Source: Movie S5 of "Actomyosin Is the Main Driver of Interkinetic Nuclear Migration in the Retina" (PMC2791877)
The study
The authors film living zebrafish embryos by confocal microscopy to follow how nuclei move between the apical and basal sides of retinal neuroepithelial cells, and interfere with different parts of the cytoskeleton to ask which of them these movements need.

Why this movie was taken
It is part of the description of microtubules after knockdown of centrin2, a centrosomal protein that forms an interface between microtubules and the centrosome. The embryo, 28 h after fertilization, received a splice-blocking centrin2 morpholino. Cells express EB3-GFP (grey/white), which binds the plus ends of growing microtubules, so growing tips appear as small moving spots ("comets"); it can also label centrosomes as bright dots. Single panel, one frame about every 12 s for 20 min 35 s; the red clock reads h:min:s. No scale bar, and the frames do not label which side is apical or basal. Unlabelled cells and structures are not identified.

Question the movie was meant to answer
Do microtubules still grow in retinal neuroepithelial cells after centrin2 knockdown, and if so, where and in which direction?

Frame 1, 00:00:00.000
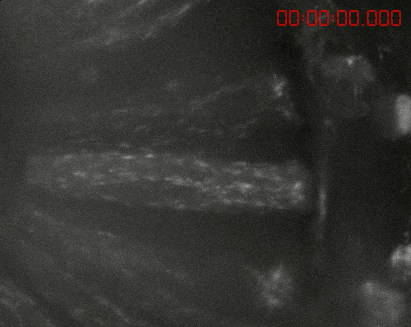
This is the retinal neuroepithelium, a pseudostratified sheet in which each slender progenitor spans from apical to basal surface while its nucleus travels between them with the cell cycle. In such cells the centrosome normally sits at the apical tip, and microtubules grow from there toward the basal side, providing a possible track for the nucleus. Centrin2 knockdown should weaken the link between microtubules and centrosome; the movie tests whether growth persists and keeps its direction.

At the start, the knocked-down cells still have many EB3-decorated microtubule ends. In the most clearly labelled progenitor, short EB3-GFP streaks fill the process and lie along its long axis, so the array remains aligned; because EB3 favours growing plus ends, many microtubules are probably polymerizing, though one frame cannot show direction. Fainter neighbours have similar lengthwise streaks.

The end facing the thin, edge-on labelled structure is probably apical: neighbouring cells splay apart toward it, and that structure could be pigment epithelium, which at this stage is already a flat sheet over the apical retina (PMC8530511). A brighter focus near this end may be a centrosome or simply clustered plus ends. A compact labelled profile near the same border has a bright focus at each of two opposite ends, with EB3 signal between them. It could be a rounded progenitor with a mitotic spindle lying parallel to the apical surface, although the fibres are not clearly resolved.

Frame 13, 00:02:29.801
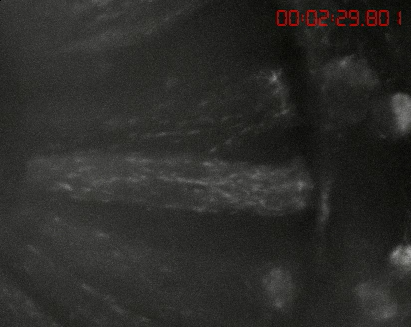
Microtubules are growing toward the basal side after centrin2 knockdown: in the brightest progenitor, the pattern of EB3-GFP streaks advances from the presumed apical tip toward the basal end from one view to the next, by about 2–3% of the visible cell length every 12 s. No comparable movement runs the other way, so most plus ends must point basally, as expected when minus ends lie apically. Because EB3 stays on an end only while it polymerizes, the constant flow also means that fresh ends keep forming. Streaks are densest in the apical part. Farther basally, several converge on a central line along which growing ends pass repeatedly, perhaps because microtubules are bundled there or squeezed past a nucleus.

A focus becomes clearer at this cell's apical tip, and a neighbour retains a bright cluster near its own apical end, finally with short rays like a small aster. Both could be centrosomes still organizing microtubules, although EB3 alone cannot prove that ends are anchored there. The compact profile keeps a sharp focus at one end, with strands running toward the other. That suits a mitotic spindle, but no division follows in this interval.

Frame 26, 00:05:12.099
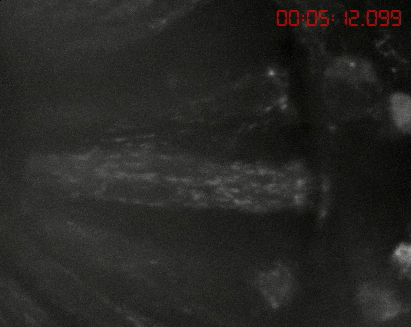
Basal microtubule growth continues in the knocked-down progenitors five minutes in: EB3 streaks in the brightest cell keep advancing away from the apical tip, mostly lengthwise, and remain densest in its apical part. The central line persists as a track: individual streaks come and go, but growing ends keep passing along the same midline, with sparser zones on either side and further streaks at the cell's edges. A lasting track suggests that microtubules there share a route, perhaps past a nucleus or along a boundary between two labelled cells.

The single apical focus in this cell gives way to two neighbouring foci by about 4:47, and both remain at 5:12. They could be a separated centrosome pair, the centrosomes of two cells, or a centrosome and a cluster of plus ends.

The neighbour's apical cluster also divides. From about 2:40 a second focus stands beside the first, and their spacing nearly doubles by 5:12, while a third lies nearer the apical border. Two foci moving apart would fit duplicated centrosomes separating before mitosis, though they could belong to adjacent cells. The compact profile keeps one sharp focus and becomes more angular, without dividing.

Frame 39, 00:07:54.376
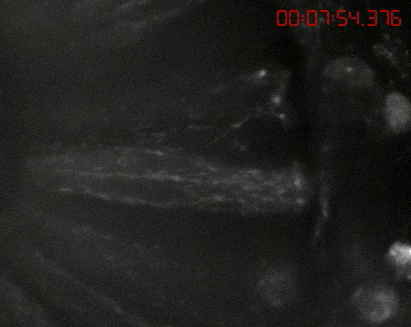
Microtubules keep growing basally in the knocked-down progenitors nearly eight minutes in, with no sign that the array is running down: EB3 streaks in the brightest cell advance at least as fast as at the start. In its basal half they follow three lasting tracks, one along each edge and a strong one down the midline, separated by two sparse zones; the edge tracks draw in toward the midline at the basal end. Ends growing around and across a nucleus could give this pattern, which would put microtubules close to the cargo that must move. Two narrow cells lying side by side could give it too; neither nuclei nor membranes are labelled.

The apical foci in this cell change spacing and number, so a fixed centrosome pair looks less likely; some are probably plus ends clustering at the tip. In the neighbour, the group nearer the border resolves into two spots, with streaks running basally from them along the bent process. The two separated foci edge basally together, while the third stays at the apical border. The compact profile fades and rounds, and its two-ended organization becomes hard to see, probably because it leaves focus.

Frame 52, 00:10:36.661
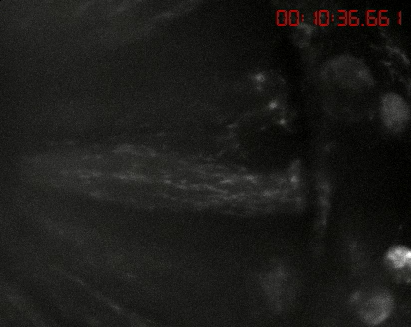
Microtubules are still growing basally beyond ten minutes without normal centrin2, and one candidate organizing site looks stable. At the brightest progenitor's apical tip, one EB3 focus stays at the same corner while the second fades. The lasting focus is probably a centrosome, the other perhaps a passing cluster of plus ends.

Lengthwise streaks keep streaming from that tip toward the basal part. The midline track persists there, but nearer the apical half the point where streaks gather onto it loses its sharp form and streaks spread across the cell's width. Microtubules may be growing over a nucleus, or the focal plane may have shifted, so a nuclear cage remains tentative.

In the neighbour, the apical foci persist while streaks extending basally from one of them appear longer by about 9:09, then break up by 10:11. With growth running basally along this process too, these are probably successive comets leaving the apical region, although the focus they start from is not certain. The two separated foci keep their spacing, while the third remains at the border.

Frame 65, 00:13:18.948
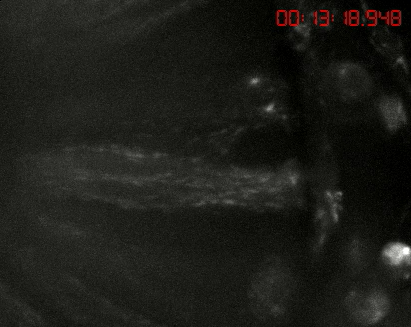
Microtubules are still growing basally after thirteen minutes of filming in the knocked-down progenitors, while a labelled cell across the apical border changes shape. In the brightest progenitor, EB3 streaks keep advancing lengthwise, and the corner focus at its apical tip blurs but returns, which supports a centrosome. Farther basally, growing ends still run along both edges and the midline, so these routes outlast many rounds of comets.

In the neighbour, streaks extend basally again between about 12:29 and 12:53, following the bend of the process, then lie farther basally at 13:18, as expected when comets travel away from the apical side. The two separated foci now stand clear of the apical border and outshine their surroundings more than before. If they are centrosomes, they may be recruiting more EB3, as centrosomes maturing toward mitosis might, but no spindle is resolved between them.

The thin cell outside the retina brightens, thickens and ends with small lobes facing away from the progenitors. Such remodelling leaves its identity open: pigment epithelium, a migrating mesenchymal cell or a macrophage are all possible, though drift in focus could contribute.

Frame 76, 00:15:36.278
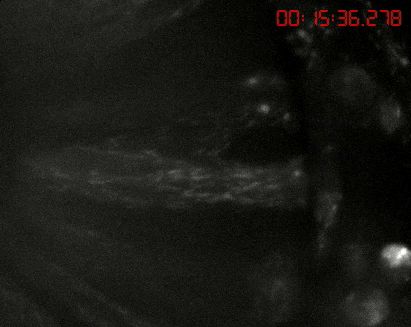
The neighbouring progenitor gives a clear view of microtubules growing basally without normal centrin2. Between 14:33 and 14:46, two EB3 streaks just basal to its foci shift together away from the apical border, keeping similar spacing, and by 15:11 a row of short streaks lies farther basally. This matches the basal flow of streaks along the whole of the brightest progenitor, so it is probably real comet movement rather than chance alignment, though which focus the comets came from is not visible. The nearest focus loses its short rays and ends as a round dot, as expected if a centrosome persists while the comets around it come and go.

The brightest progenitor keeps sending lengthwise streaks basally, and its apical focus sharpens into a compact dot, which further supports a centrosome. The cell outside the retina loses its lobes within about a minute and tapers, so those were short-lived. The retinal cells dim smoothly together while the streaks keep advancing as fast as before, so the fading is probably mostly bleaching rather than reduced growth.

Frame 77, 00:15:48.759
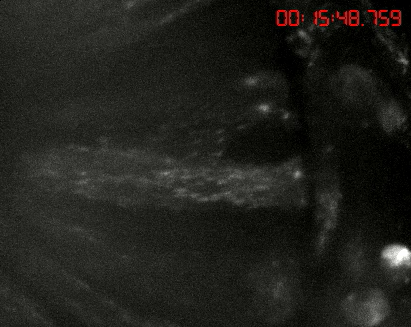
Over these 12 seconds the growing ends in the brightest progenitor move basally by about 3% of the visible cell length, while the apical foci hold position. Its longer EB3 streaks give way to many shorter, mostly lengthwise ones, yet the pattern as a whole still matches the previous view once shifted basally, and no matching shift runs apically. Comets streaming past a fixed, compact focus fit a persistent apical centrosome and microtubules whose plus ends point basally. In zebrafish sensory axons comets cover about 5–7 µm per minute (PMC5397401), or 1–1.5 µm between frames; without a scale bar, the speed here cannot be compared directly.

In the neighbour, oblique streaks farther basally become several short, roughly parallel ones. Its nearest focus stretches slightly, which could be a new comet beside it but is too brief to call.

Signal jumps by about a third in every part of the field at once, inside and outside the retina, so this is a change in imaging or display and not a burst of growth.

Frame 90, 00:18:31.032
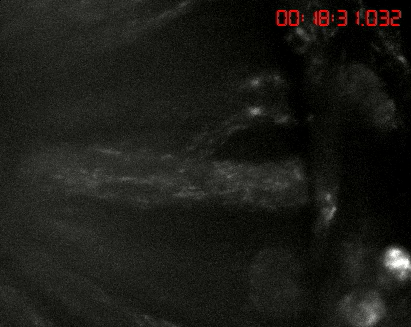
Microtubules still grow basally past eighteen minutes, and the brightest progenitor shows what looks like one starting at its apical focus. At 16:13 an EB3 streak touches that focus and points basally; at 16:26 a bright streak lies clear of it, and by 16:38 the focus is a compact dot again with streaks farther basally. The step between views is close to the speed of the other comets in this cell, so a comet leaving a centrosome is the likeliest reading. The focus then smears and fades toward 18:31 as nearby streaks blur, so it has probably drifted out of focus rather than disassembled. Farther basally, growing ends continue along both edges and the midline.

In the neighbour, streaks trace a curved path from the main focus into the basal process, ending as two nearly parallel rows. Its microtubules evidently follow the cell's bend, with the apical region the likely source. The main focus shifts slightly basally over the last minute, while the third stays at the apical border, so this is unlikely to be drift of the whole tissue; the centrosome itself may be moving.

The cell outside the retina concentrates its EB3 into a few bright spots, for reasons not resolved here.

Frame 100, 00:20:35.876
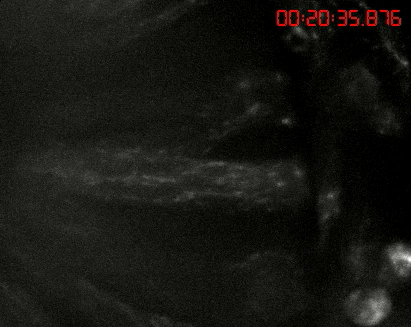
Microtubules are still growing basally when filming ends at 20:35, so reduced centrin2 has neither stopped polymerization nor reversed or scrambled the array. In the brightest progenitor, EB3 streaks keep advancing lengthwise along both edges and the midline, by about 3% of the visible cell length every 12 s, with no comparable flow toward the apical side. Its corner focus is clearer again from about 18:43 and compact by 19:58, supporting a persistent centrosome that had briefly left the focal plane.

The neighbour's main focus loosens after 19:08 and ends as an oblique streak leading into the basal process, while the third focus, still at the apical border, sharpens. Another dot becomes clear near the border beside the loosening upper focus. The border dots may be centrosomes of cells that keep them apical. The two basally displaced foci may be centrosomes leaving the focal plane or dispersing clusters of plus ends; no spindle or division resolves the choice.

Overall, the movie supports continued, axially aligned and predominantly basal growth, although not every comet can be traced to a centrosome. The cell outside the retina settles to one main EB3 spot above a tapering process, possibly its centrosome.

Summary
Retinal progenitors span the neuroepithelium from apical to basal surface. Their centrosome normally sits apically, and the microtubules running along the cell could help guide or position the nucleus. EB3-GFP reports growing plus ends. After centrin2 knockdown, the brightest progenitor sends lengthwise EB3 streaks basally from 0:00 to 20:35, by about 2–3% of its visible length every 12 s and slightly faster late than early, so its array stays dynamic, aligned and uniformly directed. In the basal half, growing ends follow lasting tracks along both edges and the midline, with sparse zones between. A corner focus at the presumed apical tip persists, sharp at 15:48, blurred toward 18:31 and compact again by the end, so it is probably a centrosome that briefly left focus. In the neighbouring labelled territory, two foci separate between about 2:40 and 5:12 and later lie farther basally, while a third stays at the apical border. The tissue's smooth dimming is probably mostly bleaching, and the step up in brightness at 15:48 affects the whole field; neither reports a change in growth.

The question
The movie answers it. Microtubules still grow after centrin2 knockdown, along the whole visible process and mostly along its axis. Direction is predominantly apical to basal: throughout the film each streak pattern matches the next when shifted basally, with no coherent shift the other way. The neighbour's oblique process behaves alike, visibly at 14:33–15:11, and one streak seems to leave the brightest cell's focus at 16:13–16:38. The study's control film of EB3-GFP shows the same basal direction. Limits remain: apical identity is inferred from anatomy, a few apically growing ends could be missed, and it is not shown that every microtubule starts at a centrosome. Without a scale bar or a measure of knockdown, comet speed and anchoring cannot be judged against normal.

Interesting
1. The neighbouring territory's two separated foci shift basally by roughly a tenth of the brightest cell's visible length by the end, while that cell's focus hardly moves. Separating centrosomes before mitosis are plausible: in the study's γ-tubulin film of the same knockdown, centrosomes leave the apical side only during mitosis. But no spindle or division follows, so centrosomes of two cells, or detachment, remain possible. The shift is fairly certain, its meaning is not. Film labelled centrioles, membrane and chromatin in knockdown and control embryos.

2. The midline and edge tracks persist throughout, with sparse zones between them. Microtubules may grow around and over a nucleus, which could help position it; two narrow cells side by side are an alternative. The tracks are certain, their cause is not. Test with nuclear and membrane markers and fast volumetric imaging.

3. The compact profile near the apical border has two opposite foci with EB3 strands between at the start, like a spindle lying parallel to the surface, but fades without visible division. It may leave focus, or mitosis may be slow. Confidence is moderate; chromatin labelling would decide.

4. The cell outside the retina changes from a thin profile to a lobed one at 13:18, then to a tapered one with a main EB3 spot at 20:35. It may be migrating, or be pigment epithelium seen at a shifting focal plane. Use pigment-cell, mesenchymal and macrophage reporters with a membrane marker.

